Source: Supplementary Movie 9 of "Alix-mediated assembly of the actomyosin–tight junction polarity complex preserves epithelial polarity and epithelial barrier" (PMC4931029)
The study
The authors compare wild-type mice with mice lacking Alix to ask what this protein does in epithelial layers of the brain, including the choroid plexus and the ependyma, the ciliated layer that lines the lateral ventricles.

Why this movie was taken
It is the wild-type recording of a fluid flow assay; a separate movie shows the knockout. A live 200 µm vibratome coronal brain slice from a 1-month-old mouse was placed in prewarmed medium containing 1 µm fluorescent latex beads, and the beads were followed by fluorescence microscopy on a Nikon C1si confocal. Green spots are taken to be the beads, which act as tracers of fluid movement; they do not label cells. The grey background is not explained in the paper; it is probably the slice. The caption gives the site as the lateral wall, but nothing in the frames is labelled. One panel, 50 frames; frame interval and scale are not given.

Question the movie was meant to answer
How do beads in the fluid move near the lateral ventricle wall of a wild-type brain slice, in what direction and how fast?

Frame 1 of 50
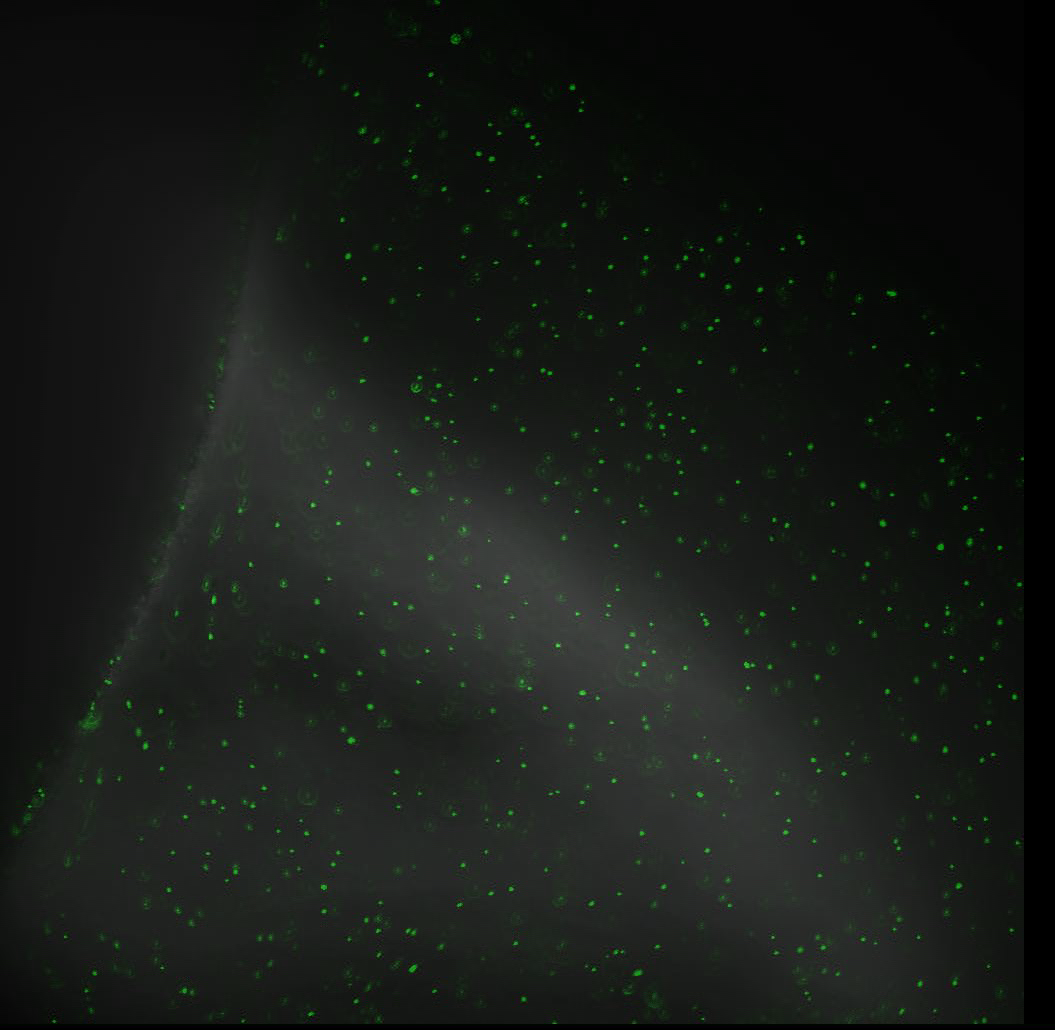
The lateral wall of the ventricle is lined by ependyma, a single layer of cells that mostly carry tufts of motile cilia. Work in other preparations shows that these cilia beat in a shared orientation set by planar polarity, with basal bodies aligned within and between cells. Their combined strokes drive a thin layer of cerebrospinal fluid along the wall, while bulk fluid moves by other forces as well. In this slice, secretion and the pressure of an intact ventricle are largely gone, so directed, wall-hugging bead transport would point to ciliary pumping. Alix matters here because losing an epithelial scaffold could disturb the organisation that pumping depends on; this wild type sets the baseline.

The beads are already dispersed through the fluid at several depths, the ringed ones being out of focus. They stop at a sharp oblique border, beyond which almost none appear; this is probably the ependymal surface, with tissue on the bead-free side, though no cilia are resolved. Some beads lie along the border, perhaps held there or caught in the near-wall layer. Several nearby appear stretched or repeated in short rows roughly along it, unlike the compact spots farther away, hinting at faster movement during acquisition. One frame cannot establish direction or speed.

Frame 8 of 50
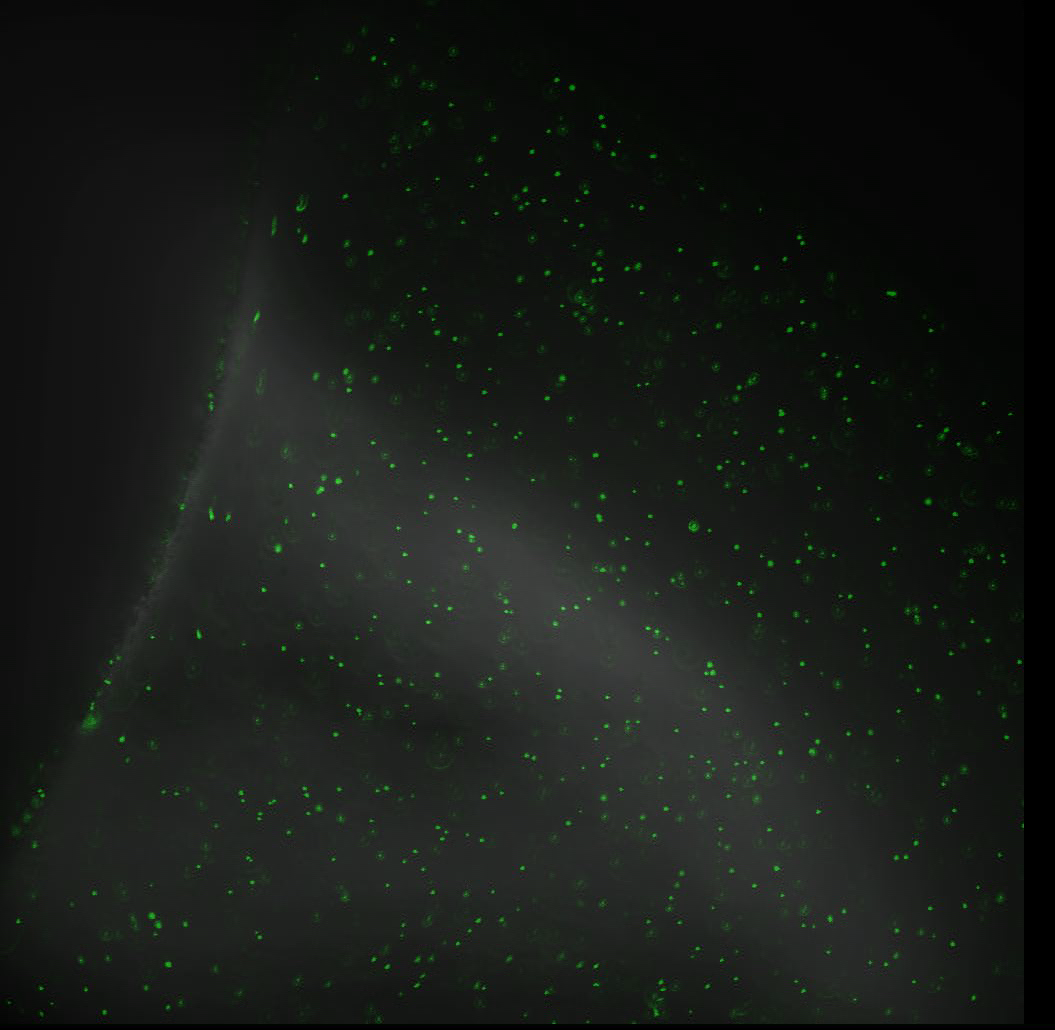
The ependyma is probably driving fluid along its surface, fastest close to the wall. New beads there are drawn out parallel to the border, while those farther into the fluid remain compact. Diffusion would not align beads this way, so this supports shear from beating cilia, although the cilia are unresolved and a general current in the dish could contribute.

The slice itself is not drifting: the border, a bead clump on it and several smaller beads stay in place, as do a few beads on the far side of the fluid. The border beads I left undecided earlier are therefore mostly held, perhaps stuck to the surface, and do not report flow. Nearly all other beads are rearranged from frame to frame, even far from the wall, so motion extends well into the fluid, perhaps as return circulation. Individual beads cannot be matched securely between frames, so neither direction along the wall nor speed is established yet.

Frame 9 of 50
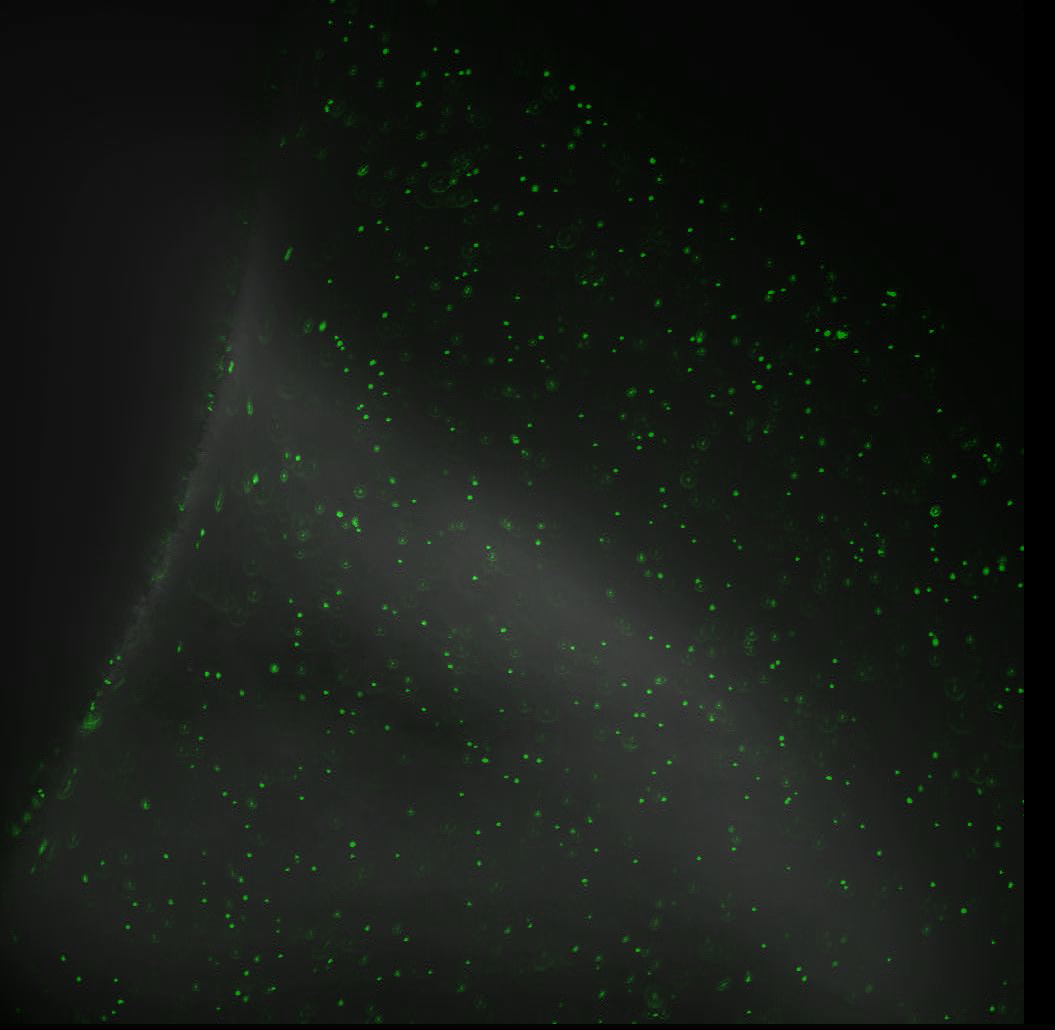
The ependyma probably keeps its near-wall stream going along the whole visible stretch of the wall. Free beads beside the surface are again drawn out roughly parallel to it, now also near its lower end past the stuck clump, while most beads farther out stay compact. A layer that persists at changing bead positions fits many ciliated cells pushing together better than a few stuck or misshapen beads, though a dish current remains possible.

The slice holds still, and the few unmoving beads on the far side lie in an oblique row near where beads thin out. That row may mark the opposite ventricular wall, which would make the fluid a confined, widening space where wall-driven flow could recirculate.

Across this space most free beads have rearranged again. Single steps are still too large to match beads reliably, and because confocal scanning distorts moving beads, streak length does not give their speed; direction also remains open.

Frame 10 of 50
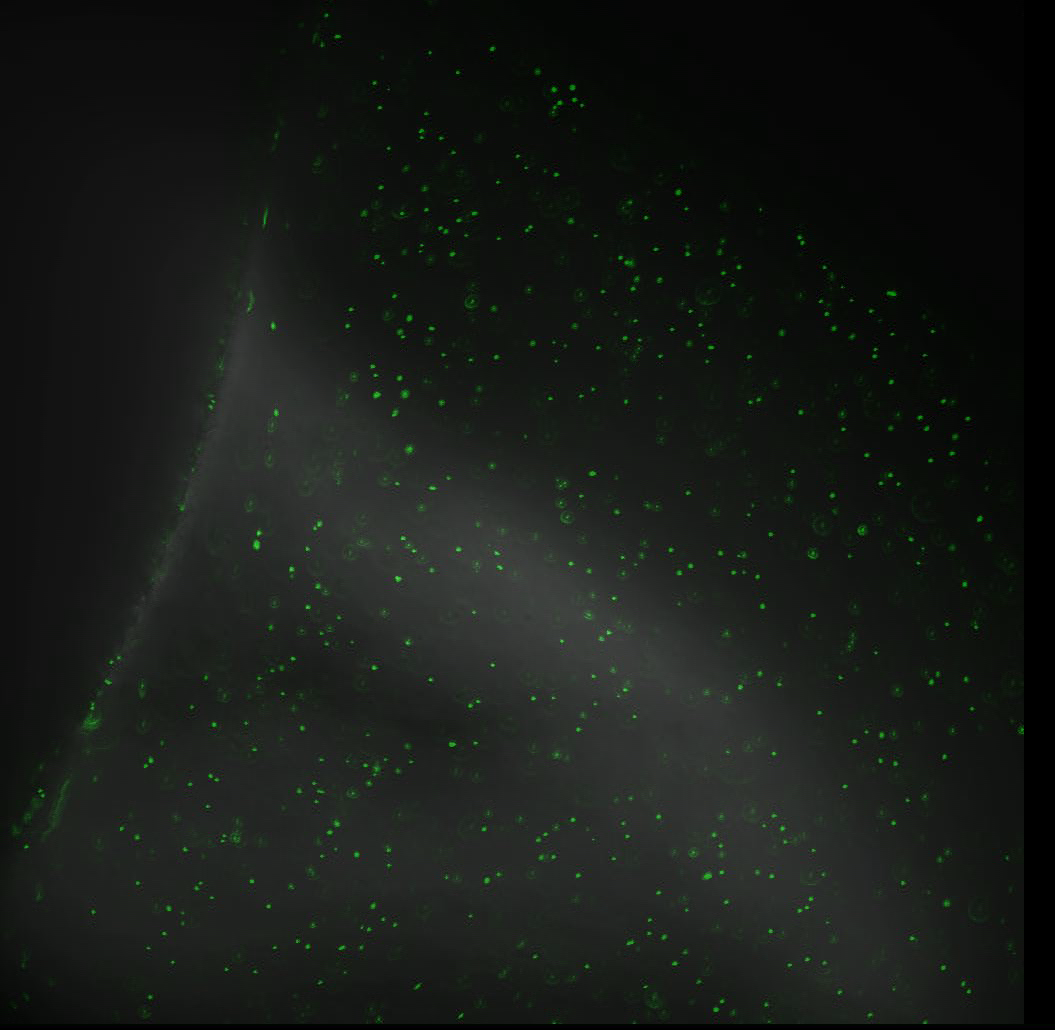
The ependyma probably keeps pushing fluid along its surface, and the near-wall stream now shows up farther along the upper border. Free beads there appear as thin streaks lying along the wall, and a longer one lies beyond the stuck clump at the lower end. Their tilt follows the local wall at both ends, which suits propulsion by the ciliated surface, although any current guided by the wall would also run parallel to it.

Along the middle stretch, the elongated beads of the last frame are gone and few have replaced them. My earlier "whole visible stretch" therefore holds only across frames. This gap need not mean that cilia stopped: the stream may simply have carried those beads away before others entered the focal plane.

The clump and the oblique far row stay fixed while beads across the open fluid rearrange, so the fluid moved and not the slice. Direction and speed remain unresolved.

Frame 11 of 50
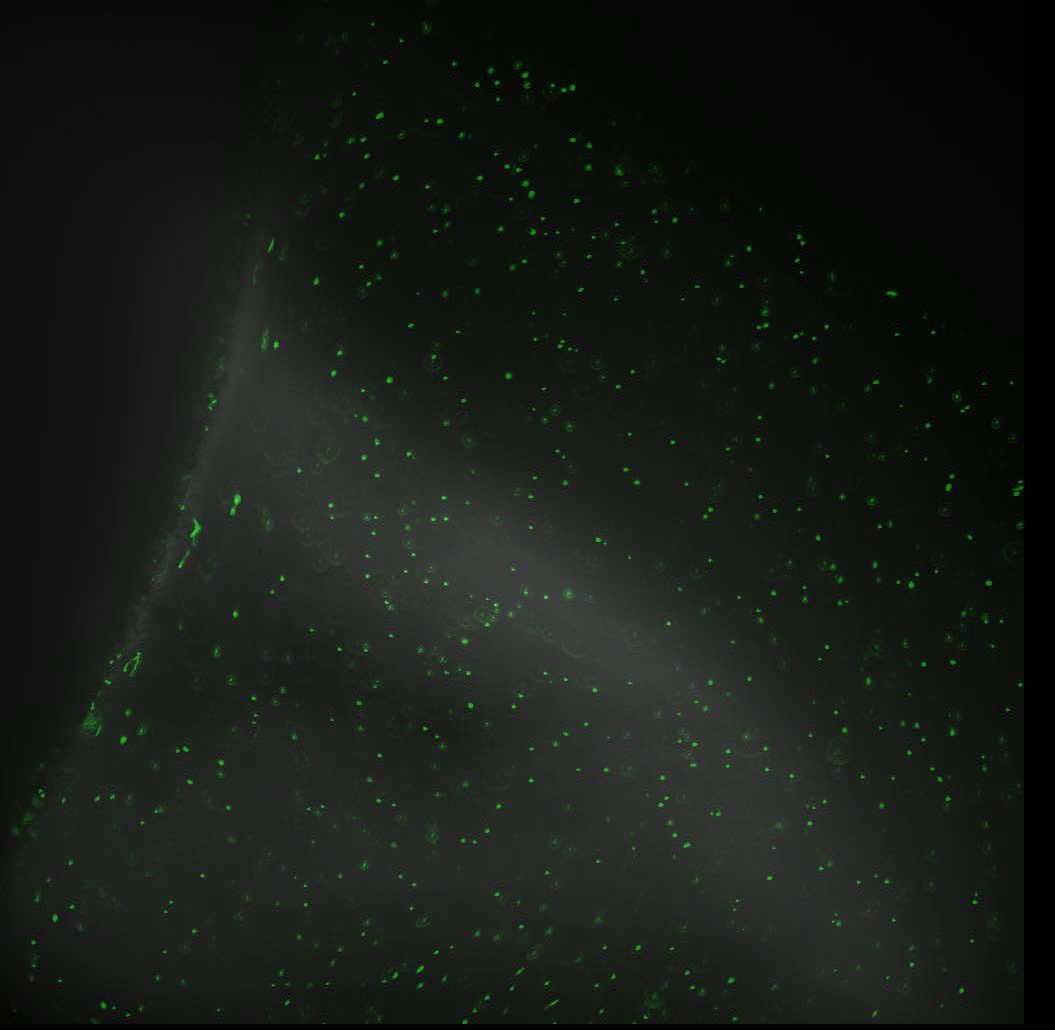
The ependyma probably still drives a near-wall stream, and the middle stretch that looked empty last frame has beads in it again. Several bright, elongated beads now lie close to that part of the wall. So few free beads lie there at any moment that a gap of one frame can arise by chance, and it says nothing about whether cilia paused. The long streak beyond the stuck clump has gone.

The beads closest to the surface are not all straight streaks: one is kinked and another looks forked. Beads within reach of beating cilia could be jostled to and fro while being scanned, whereas smooth flow just above the tips would leave straighter streaks. Overlapping beads or small aggregates could look the same, so this is only a hint.

Well away from the wall, at the lower edge of the fluid, several free beads are also drawn out obliquely. This weakens my earlier picture of fast motion only beside the wall, and suggests return circulation or a dish current there. The clump and far row remain fixed; direction and speed remain unresolved.

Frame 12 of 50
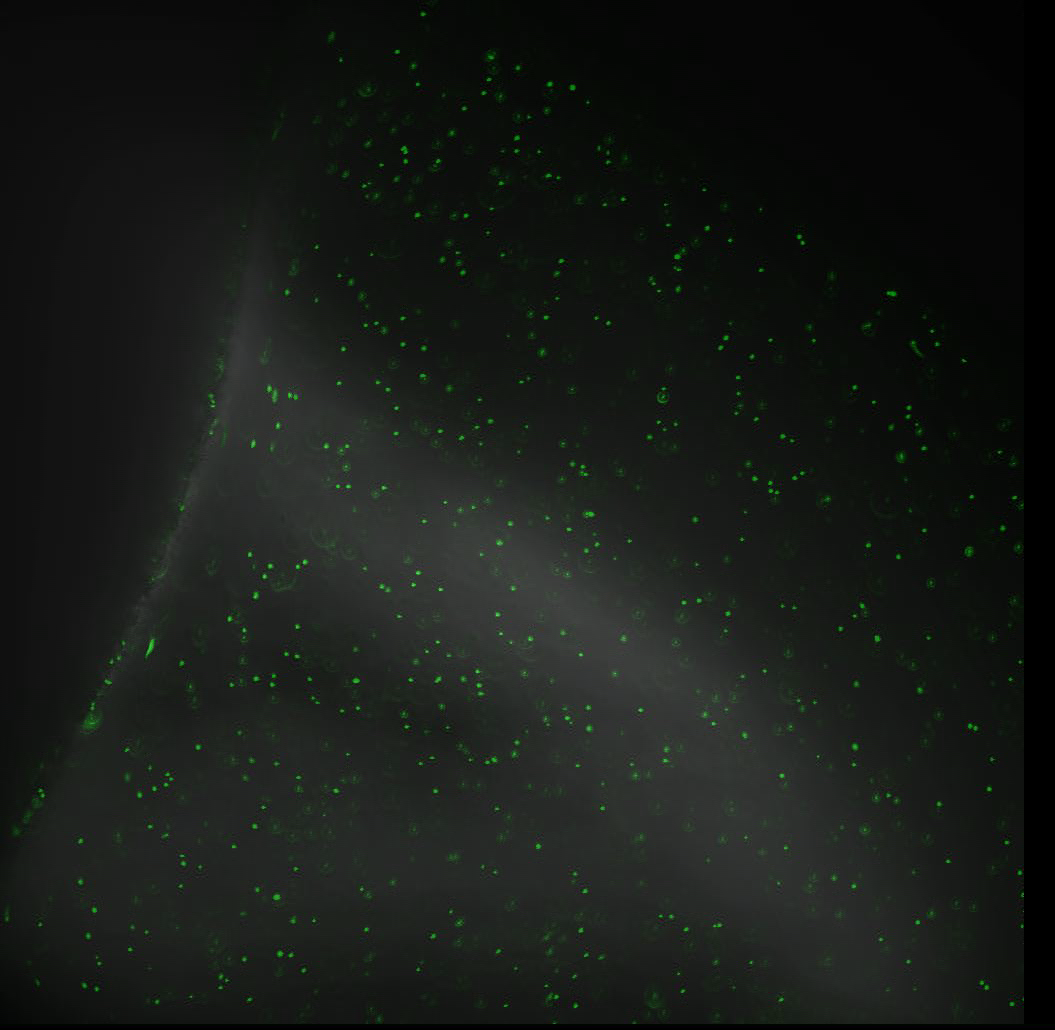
The ependyma probably clears beads from its surface quickly, since the fluid beside the middle wall has exchanged its bright beads within one frame interval. The kinked and forked beads are gone, so they were neither stuck to the tissue nor held in place by cilia. Whether beating cilia distorted their shapes stays untested. In their place, one smooth streak lies parallel to the wall above the stuck clump, and several short, slightly elongated beads sit higher up, a little off the surface. Beads on the border itself have not moved, so attached and carried beads lie very close together, as expected of a stream running just above the cells.

At the lower edge of the fluid, the oblique streaks have given way to mostly compact beads. A different set of beads is in view there, so one frame cannot tell whether the motion I read as return circulation or a dish current has stopped. The new near-wall streak could have come from either side, so direction and speed remain unresolved.

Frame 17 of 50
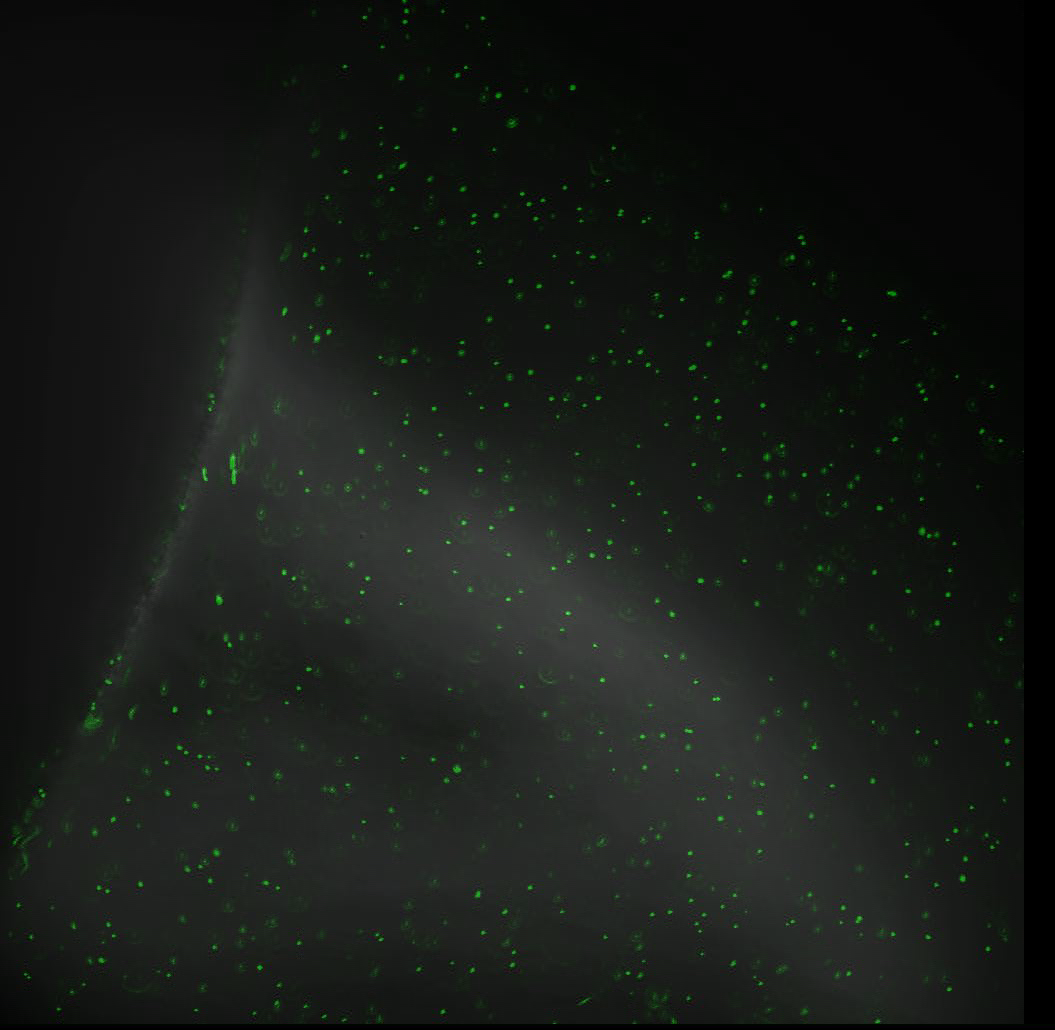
The ependyma probably still drives a recurring near-wall stream. Elongated beads appear at different places along the upper and middle wall over these frames. Two frames back, a dotted line of signal hugged the upper border itself and was gone one interval later; several beads, or one caught repeatedly as it moved, passed very close to the cells without sticking. Now a bright, broken streak lies just off the middle wall, with a shorter one nearer the surface. One bead moving through the scan, or two beads in line, could make the broken streak.

Near the lower end, past the stuck clump, several curved streaks hug the border. Cilia could be jostling beads there, or the stream could be swirling over uneven tissue; beads loosely tethered to the surface are another possibility.

A thin oblique streak lies at the lower edge of the fluid, slanted like the beads seen there before, so a dish current or return flow is probably still at work there.

The clump and far row stay fixed while the open fluid rearranges. Even bright near-wall beads cannot be matched securely across frames, so direction and speed remain unresolved.

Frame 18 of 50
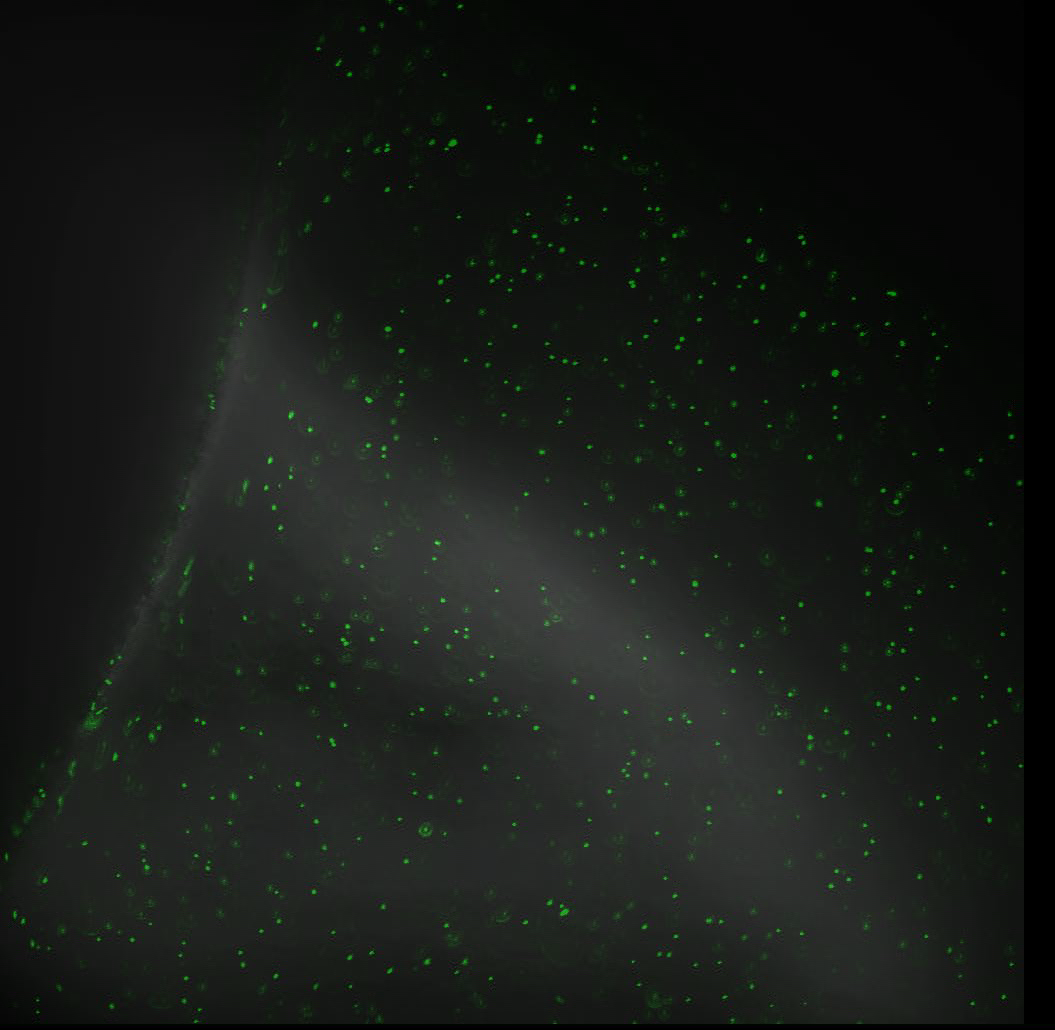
The ependyma probably still propels the fluid beside it, and elongation now falls off with distance from the surface. Just off the wall above the stuck clump, a thin, segmented streak lies parallel to the border; beads slightly farther into the fluid are only a little drawn out, and those beyond are compact. Such a gradient is expected if the moving surface layer drags on slower fluid outside it, although wall-guided dish flow is not excluded.

Past the clump, the curved streaks have gone and short, wall-aligned beads occupy the nearby fluid. Tethering, which I had left open, is therefore less likely than beads passing through, perhaps in swirling flow. The thin streak at the lower edge has also gone, but several short beads there still slant the same way, so that motion has not stopped.

The bright broken streak of the last frame may have travelled down the wall to become the new one, but their shapes differ and other beads could have supplied it. The clump and far-side beads remain fixed; direction and speed are still unresolved.

